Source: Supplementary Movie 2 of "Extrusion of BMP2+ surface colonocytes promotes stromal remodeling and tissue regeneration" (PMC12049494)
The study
The authors use mouse colitis, colon organoids and organoid-stroma co-cultures to test how the inflammatory cytokine interferon gamma (IFN-γ) and signals from stromal cells act on the colon epithelium.

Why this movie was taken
It compares mouse colon organoids in three conditions, labelled left to right: Untreated, IFN-γ, and IFN-γ+HGF (hepatocyte growth factor, a growth and motility factor). The paper calls them progenitor cells: organoids in full growth-factor medium, which enriches for stem and progenitor cells. The methods give 50 ng/ml mouse IFN-γ; the HGF dose is not stated. Bright-field time-lapse, no fluorescent marker; the paper gives ×200 magnification. The caption states 24 h; the methods give one z-stack (ten slices) every 20 min. The small printed clock is hard to read. Scale bar 30 µm according to the caption. The organoids differ in size at the start. The Untreated panel is black in the last frame; the paper does not explain this, and it should not be read as biology.

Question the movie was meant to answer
How do organoid size and shape change over time in each condition, and do the conditions differ?

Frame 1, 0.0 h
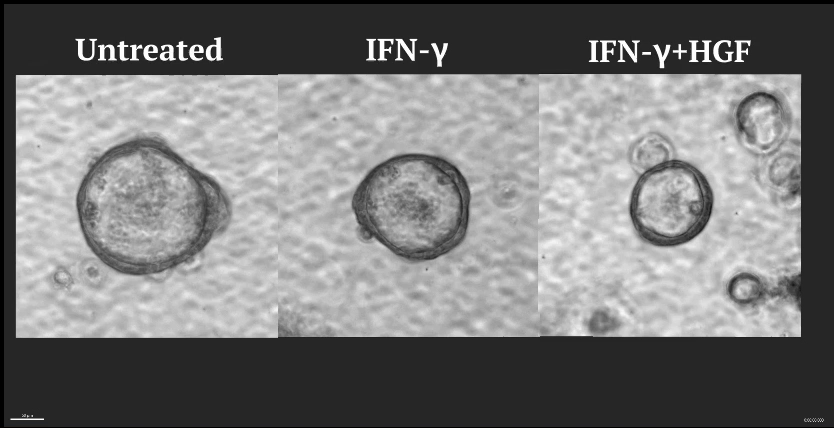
Each organoid is a closed epithelial sphere grown from mouse colon stem and progenitor cells. In such cysts the basal side normally faces the surrounding matrix and the apical side faces a sealed lumen. Dividing cells enlarge the wall while ion transport draws water inward, so size depends on cell number, fluid pressure and tight junctions that hold the fluid in. Full growth-factor medium favours this thin-walled cystic form over differentiated, budded crypts.

The experiment sets an inflammatory signal against a repair signal. In other work, IFN-γ acts through JAK-STAT1 and can slow proliferation, loosen the barrier and kill intestinal epithelial cells, whereas HGF activates the MET receptor, promoting survival, growth and motility. The question is whether HGF changes the IFN-γ response.

All three main organoids start intact: a continuous wall, dark from its refraction of light, encloses a clear, open lumen, with no sign of collapse. The untreated organoid carries a side bulge, either an outpocketing of its wall or a neighbour pressed against it; the IFN-γ organoid has a smaller one. The untreated cyst is largest and the IFN-γ+HGF cyst smallest and roundest, with several small cysts nearby, so each must be judged against its own starting size.

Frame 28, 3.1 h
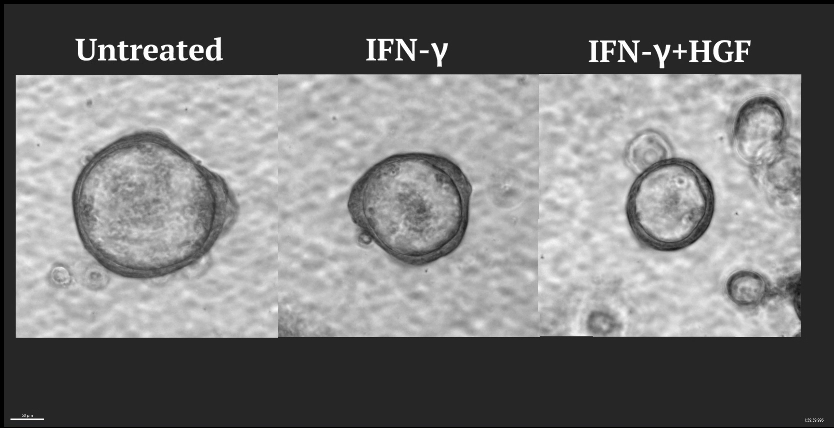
All three epithelia are still sealing and inflating their lumens, but the IFN-γ cyst is already falling behind. The untreated and IFN-γ+HGF cysts widen by roughly 7-8% in diameter, about a quarter in volume if roughly spherical, while the IFN-γ cyst gains about 4% and slows towards the end of the interval. No sudden collapse signals a leak. Continued ion-driven water entry is the likely main cause, with the wall stretching or adding cells to keep pace; bright-field cannot separate these contributions.

In the untreated organoid, the enlarging main lumen pushes its wall toward the side bulge, which becomes narrower and more pointed. The IFN-γ cyst becomes more angular, with thicker corners at opposite sides, perhaps from uneven wall tension or cell crowding rather than damage. The IFN-γ+HGF cyst stays nearly round.

The printed clock reads only about 2 h here. In other epithelia, IFN-γ activates STAT1 within minutes, but barrier loss and death usually take many hours, so an early slowdown would more easily reflect reduced secretion than damage. With one cyst per condition it could also be ordinary variation.

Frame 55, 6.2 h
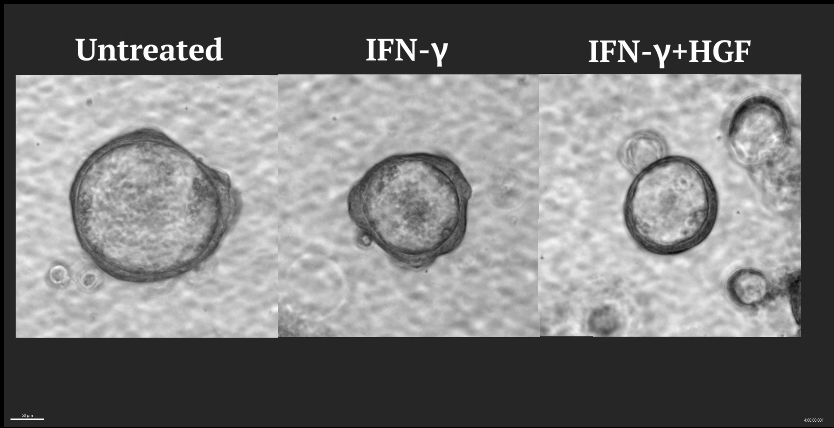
The IFN-γ organoid has now clearly parted from the others: its outer span no longer changes, while the untreated and IFN-γ+HGF cysts grow by roughly another 4% and 6% in diameter. Its lumen, having just stopped widening, now narrows by about 3% as the wall thickens and bulges at several corners, including a new lobe along its lower side. The change is gradual, with no visible rupture.

Fluid entry probably no longer exceeds loss, letting a less stretched wall thicken and bulge. Reduced ion transport or leakier junctions would both fit. Opening the junctions need not be the cause: in human stem-cell-derived intestinal organoids, three days of IFN-γ made some cystic organoids smaller, darker and convoluted while junction proteins stayed in place (PMC7794932). The angularity and slow growth at 3.1 h may therefore have been an early response, though local crowding or folding remains possible.

The IFN-γ+HGF cyst stays smooth, with a few small rounded bodies in or over its lumen, perhaps shed cells. Its continued inflation is consistent with HGF sustaining growth, but one organoid per condition cannot establish this.

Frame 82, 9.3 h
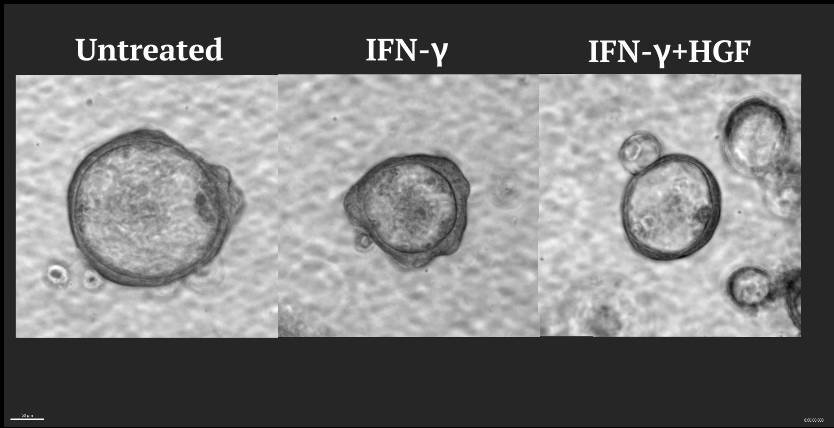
The split between conditions widens: the IFN-γ epithelium stays stalled and its lumen shrinks by another 3% or so, while the untreated cyst gains roughly 4% in diameter and the IFN-γ+HGF cyst about 8%. The IFN-γ wall thickens along one side and draws one corner into a blunter cone, so its outer span holds even as the lumen narrows. This slow, continuous change suggests gradual fluid loss or reduced secretion, with less stretched cells becoming taller or crowding locally; contraction of the wall could contribute. No rupture or mass shedding is visible.

The IFN-γ+HGF cyst keeps a smooth, closed wall, so it still holds fluid. Small bodies against its inner wall give way to a compact dark clump, perhaps extruded or dying cells. A similar dark patch becomes more compact beside the untreated bulge, so this feature is not specific to IFN-γ. HGF may be preserving inflation, but the smaller starting size could also favour faster proportional growth.

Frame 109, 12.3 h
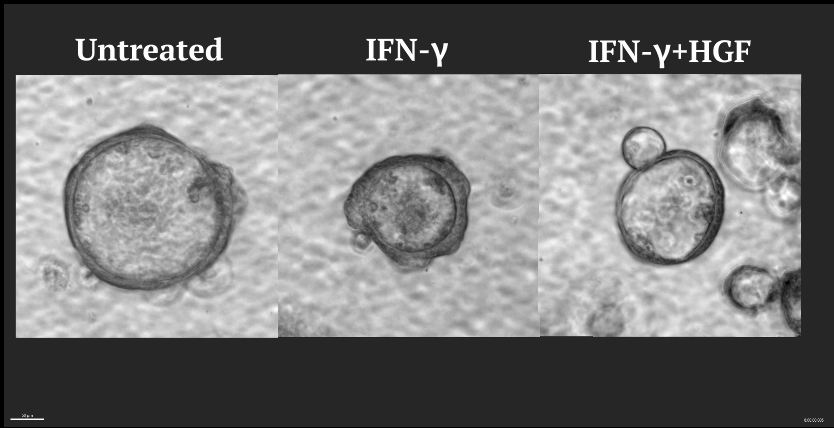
The IFN-γ+HGF epithelium is now inflating fastest in proportion, about 8% in diameter, while the untreated cyst gains roughly 4-5% and the IFN-γ organoid hardly changes its outer span. In absolute terms the gap is small: over about two hours on the printed clock, the IFN-γ+HGF wall moves outward at roughly 1.9 µm per hour and the untreated wall at 1.6. Net fluid entry per area of wall is therefore similar in these two cysts, and much of the proportional difference comes from starting size. The IFN-γ+HGF wall remains closed and looks thin along one side, consistent with fluid pressure stretching it. Entry still exceeds loss despite IFN-γ, perhaps because MET signalling supports secretion, the seal or cell supply.

The IFN-γ cyst keeps its thick, lobed wall and small lumen, and its pointed corner rounds off further. It looks arrested rather than collapsing, so secretion and leakage may be nearly balanced.

Small rounded bodies appear in or over the IFN-γ+HGF lumen, and dark clumps also multiply along the untreated inner wall. Both are probably shed cells, suggesting turnover alongside growth. Beside the IFN-γ+HGF cyst, a larger neighbour becomes irregular, with a thickened, pointed cap, although it lies partly out of focus. Organoids given HGF thus may not all respond alike.

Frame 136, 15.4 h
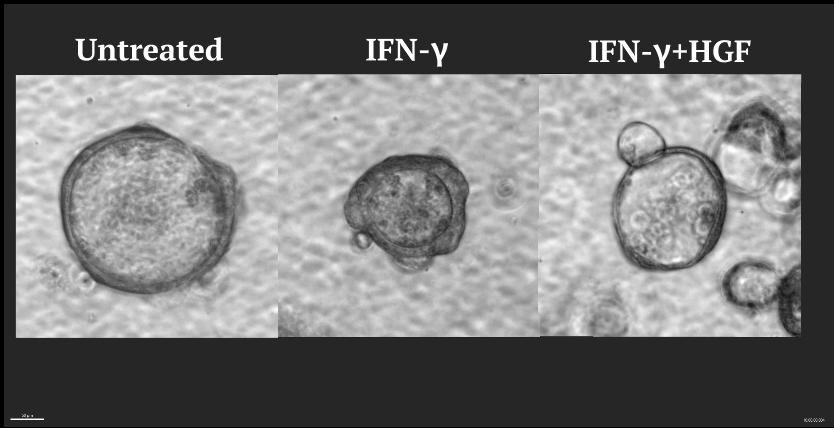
The IFN-γ+HGF epithelium keeps inflating, by roughly 8% in diameter, while the untreated cyst slows to about 3% and the IFN-γ organoid holds its outer span. The untreated side bulge flattens into the main outline, as expected if it is an outpocketing being stretched out by lumen pressure.

The IFN-γ lumen loses another 6% or so in diameter, faster than before, and becomes darker and more granular. Its thick, lobed wall may be covering more of the cavity, or cell debris may be building up inside; bright-field cannot separate these. It still does not collapse.

More rounded bodies accumulate in or over the IFN-γ+HGF lumen, probably shed, swollen cells, so HGF has apparently not stopped cell loss; growth simply outpaces it. The small attached cyst enlarges and becomes pear-shaped toward the main organoid. A boundary still separates them, so this shows adhesion or squeezing rather than fusion. The irregular neighbour's thick cap extends farther over its cavity, reinforcing that responses under HGF vary.

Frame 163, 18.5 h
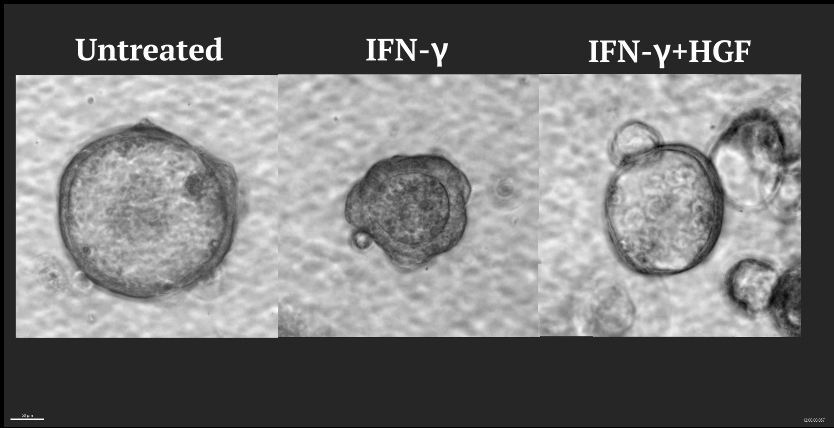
The IFN-γ+HGF epithelium keeps inflating steadily, by another 5-6% in diameter, while the untreated cyst slows to about 2-3% and the IFN-γ organoid still holds its outer span. Both inflating cysts must therefore still be largely sealed. The untreated slowdown may reflect rising wall or matrix resistance, and a dark clump of probably shed cells compacts beside its former bulge.

The IFN-γ lumen narrows by about another 5% and fills in further: separate dark bodies give way to a dense, evenly granular texture, and the lower lobe darkens and joins the main outline more smoothly. Wall thickening over the cavity or retained debris remain the likely explanations, with no abrupt collapse.

As the IFN-γ+HGF cyst expands, its small attached neighbour flattens into a dome against it, with a boundary still visible, so compression or overlap fits better than fusion. The capped neighbour swells until it meets the main cyst, and thick folds now cross its still broad cavity, so it holds fluid although its wall is uneven. Another small cyst also keeps enlarging, but a dense organoid pressing on its side indents it; its lumen changes shape rather than shrinking. Crowding, as well as uneven HGF responses, may therefore shape these neighbours.

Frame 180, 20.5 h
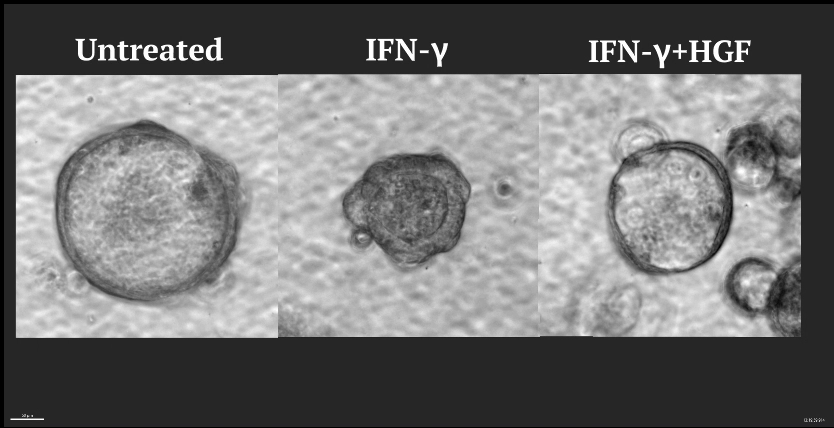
An organoid beside the IFN-γ+HGF cyst now loses its lumen abruptly: the capped neighbour, pressed against the main cyst, falls from a broad cyst to a small, dense body, mostly within the single 20-minute step just after 18.5 h, and compacts further by 19.2 h. This is far faster than growth arrest or reduced secretion could act, so its wall probably leaked or tore, letting fluid out and the epithelium recoil. Osmotically inflated Hydra tissue spheres also inflate and deflate in cycles (PMC8664257), so IFN-γ barrier damage is not the only explanation; contact with its swelling neighbour is another.

The main IFN-γ+HGF epithelium stays sealed. It widens by 5-6% but barely lengthens, and the whole cyst shifts a few micrometres toward the space its neighbour vacated. Part of this is probably released compression rather than new growth. Its rounded luminal bodies become less distinct, perhaps through breakdown or drifting out of focus.

The untreated cyst gains about 3-4%, so its slowdown has not continued. The IFN-γ organoid keeps its span, but its lumen edge breaks up and its lobes sharpen, consistent with continued wall folding inward.

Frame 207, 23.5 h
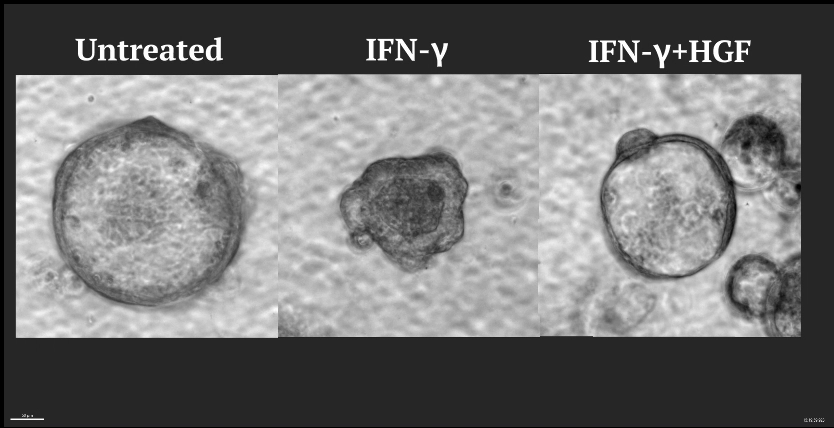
The three main organoids now follow different courses. The IFN-γ+HGF epithelium widens by a further 8% or so with its wall intact, the untreated cyst gains about 4%, and the IFN-γ organoid stays arrested. In the IFN-γ organoid, the shrinking cavity turns dark and angular inside a paler, scalloped wall, and a compact dark clump forms in one corner. That contrast now favours packed debris or shed cells in the lumen over wall simply covering it, while the wall, no longer stretched, thickens and buckles.

The small cyst attached to the IFN-γ+HGF organoid shrinks gradually, then its clear cavity becomes dense and granular in one 20-minute step at about 23.3 h. It probably deflated, although it had also come into focus. Where its fluid went is unclear: its volume is only about 1% of the main cyst's, so emptying into the main lumen would leave no visible jump in size.

The neighbour that lost its lumen earlier did not simply stay small: it rounds up and widens slowly, consistent with resealing and refilling, though another organoid overlaps it. HGF is thus associated with sustained inflation here, but not uniformly.

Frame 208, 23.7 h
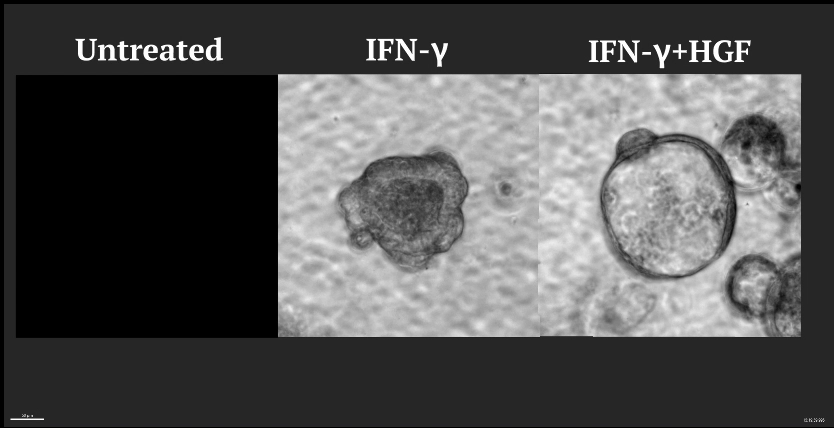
Only the IFN-γ organoid is newly imaged in this step, and it remains arrested. It keeps its small outline, with the edge slightly more scalloped. Its dark core looks more even, the corner clump blurs and its angular edge softens. These changes over one 20-minute step could be slight refocusing or settling contents, so packed debris remains likely but not proven. The IFN-γ+HGF panel repeats its previous image, so that cyst's state rests on about 23.3 h, when its wall was thin and continuous. The untreated cyst is not imaged here, and its fate rests on 23.5 h, when it was intact.

Over the movie, IFN-γ stopped expansion without outright collapse, while the other two cysts kept inflating. The main IFN-γ+HGF epithelium grew most in proportion, but its radius rose by about 26 µm against 24 µm for the untreated cyst and 3 µm for the IFN-γ organoid. HGF thus goes with net fluid entry per area of wall close to untreated rather than beyond it, whether by supporting secretion, the seal or cell supply. Starting sizes, deflating neighbours and one main organoid per condition limit that inference, and there is no HGF-only control.

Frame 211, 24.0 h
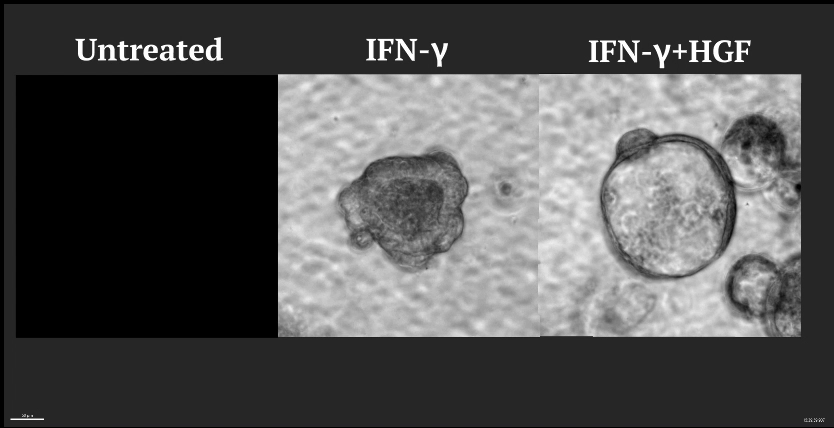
No new biological state is recorded in this last step: both visible panels hold still images while the printed clock runs on, from about 15.3 to 15.5 h. The unchanged lobes, wall and dark core of the IFN-γ organoid therefore add no proof of its stability, and the unchanged IFN-γ+HGF cyst should not be read as a pause in inflation. The untreated cyst remains unseen.

The earlier conclusion stands with its limits: IFN-γ goes with arrested expansion and a thick, lobed wall, and HGF with sustained inflation of the main cyst. Whether HGF acts through secretion, barrier sealing or cell supply cannot be settled here.

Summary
Colon progenitor organoids are sealed epithelial cysts. Their size reflects fluid secreted into the lumen, the junctions that retain it, and the balance of cell gain and loss. All three main cysts began intact and inflating, but the IFN-γ cyst gained only about 4% in diameter by 3.1 h, half as much as the others, and then stopped. Its outer span held while its lumen lost at least a fifth of its diameter, its wall thickened into lobes, and its cavity darkened (15.4–23.5 h), without sudden collapse. Reduced secretion, leakage, wall contraction or cell loss could each contribute.

The untreated cyst kept inflating, absorbing much of its side bulge and gaining roughly 40% in diameter by 23.5 h. The main IFN-γ+HGF cyst gained roughly 68%, keeping a closed, thinning wall while rounded bodies, probably shed cells, appeared in or over its lumen. In radius the two gained nearly the same, about 24 and 26 µm, against 3 µm with IFN-γ alone. HGF thus goes with near-untreated net fluid entry per area of wall. Its neighbours varied: one lost its lumen within about 20 minutes after 18.5 h and partly refilled, and a small attached cyst probably deflated near 23.3 h.

These times follow the 24 h caption. The printed clock, and one new image per 20 min, indicate about 15.5 h in all, so clock times are about two thirds of those given here.

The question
The movie answers this partly. The three main organoids clearly differ: untreated grows and stays mostly rounded, IFN-γ stops expanding and becomes lobed with a small dark lumen, and IFN-γ+HGF expands most in proportion and stays smooth. The 0.0, 9.3, 15.4 and 23.5 h frames show this best. From 23.7 h the untreated organoid is not visible and the last images are repeats, so 23.5 h is the safer endpoint.

Whether the treatments caused these differences is less certain: there is one main organoid per condition, starting sizes differ, neighbours under HGF respond unevenly, and HGF alone was not tested. The degree of IFN-γ arrest also varies: in Supplementary Movie 1 an IFN-γ cyst still grew by about 45% in diameter, against about 75% untreated, while in Supplementary Movie 3 one shrank sharply. Bright-field cannot identify the mechanism.

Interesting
First, the IFN-γ organoid keeps its outer span while its lumen shrinks and its wall thickens and buckles. Fluid loss may be relaxing the wall, or actomyosin may be contracting it. In pancreatic organoids, a leakier epithelium lowers lumen pressure and turns round lumens complex (PMC12807866), and IFN-γ makes some human intestinal cysts smaller, darker and convoluted without displacing junction proteins (PMC7794932). The shape change is clear; the cause is uncertain. Dextran leakage, forskolin-induced swelling and myosin inhibition, with a membrane label, would separate these.

Second, organoids sharing IFN-γ+HGF diverge: the main cyst inflates while a neighbour thickens a cap from 12.3 h, swells against the main cyst and then suddenly deflates. MET levels, cell state or crowding could differ, or pressure could have burst it. I am confident of the divergence, not its cause. Tracking many isolated organoids with MET staining, HGF alone and a MET inhibitor would test this.

Third, rounded bodies multiply in or over the expanding IFN-γ+HGF lumen around 15.4 h, then become less distinct. HGF may offset cell loss rather than prevent it. In Supplementary Movie 3, apoptotic-cell stain collects in the lumens of both control and IFN-γ cysts and fills the shrinking IFN-γ one, so shed dying cells are plausible here, including in the dark IFN-γ core. Confidence is moderate to low because this movie has no death stain and focus matters; caspase and membrane-permeability dyes with EdU labelling and full z-stacks would help.

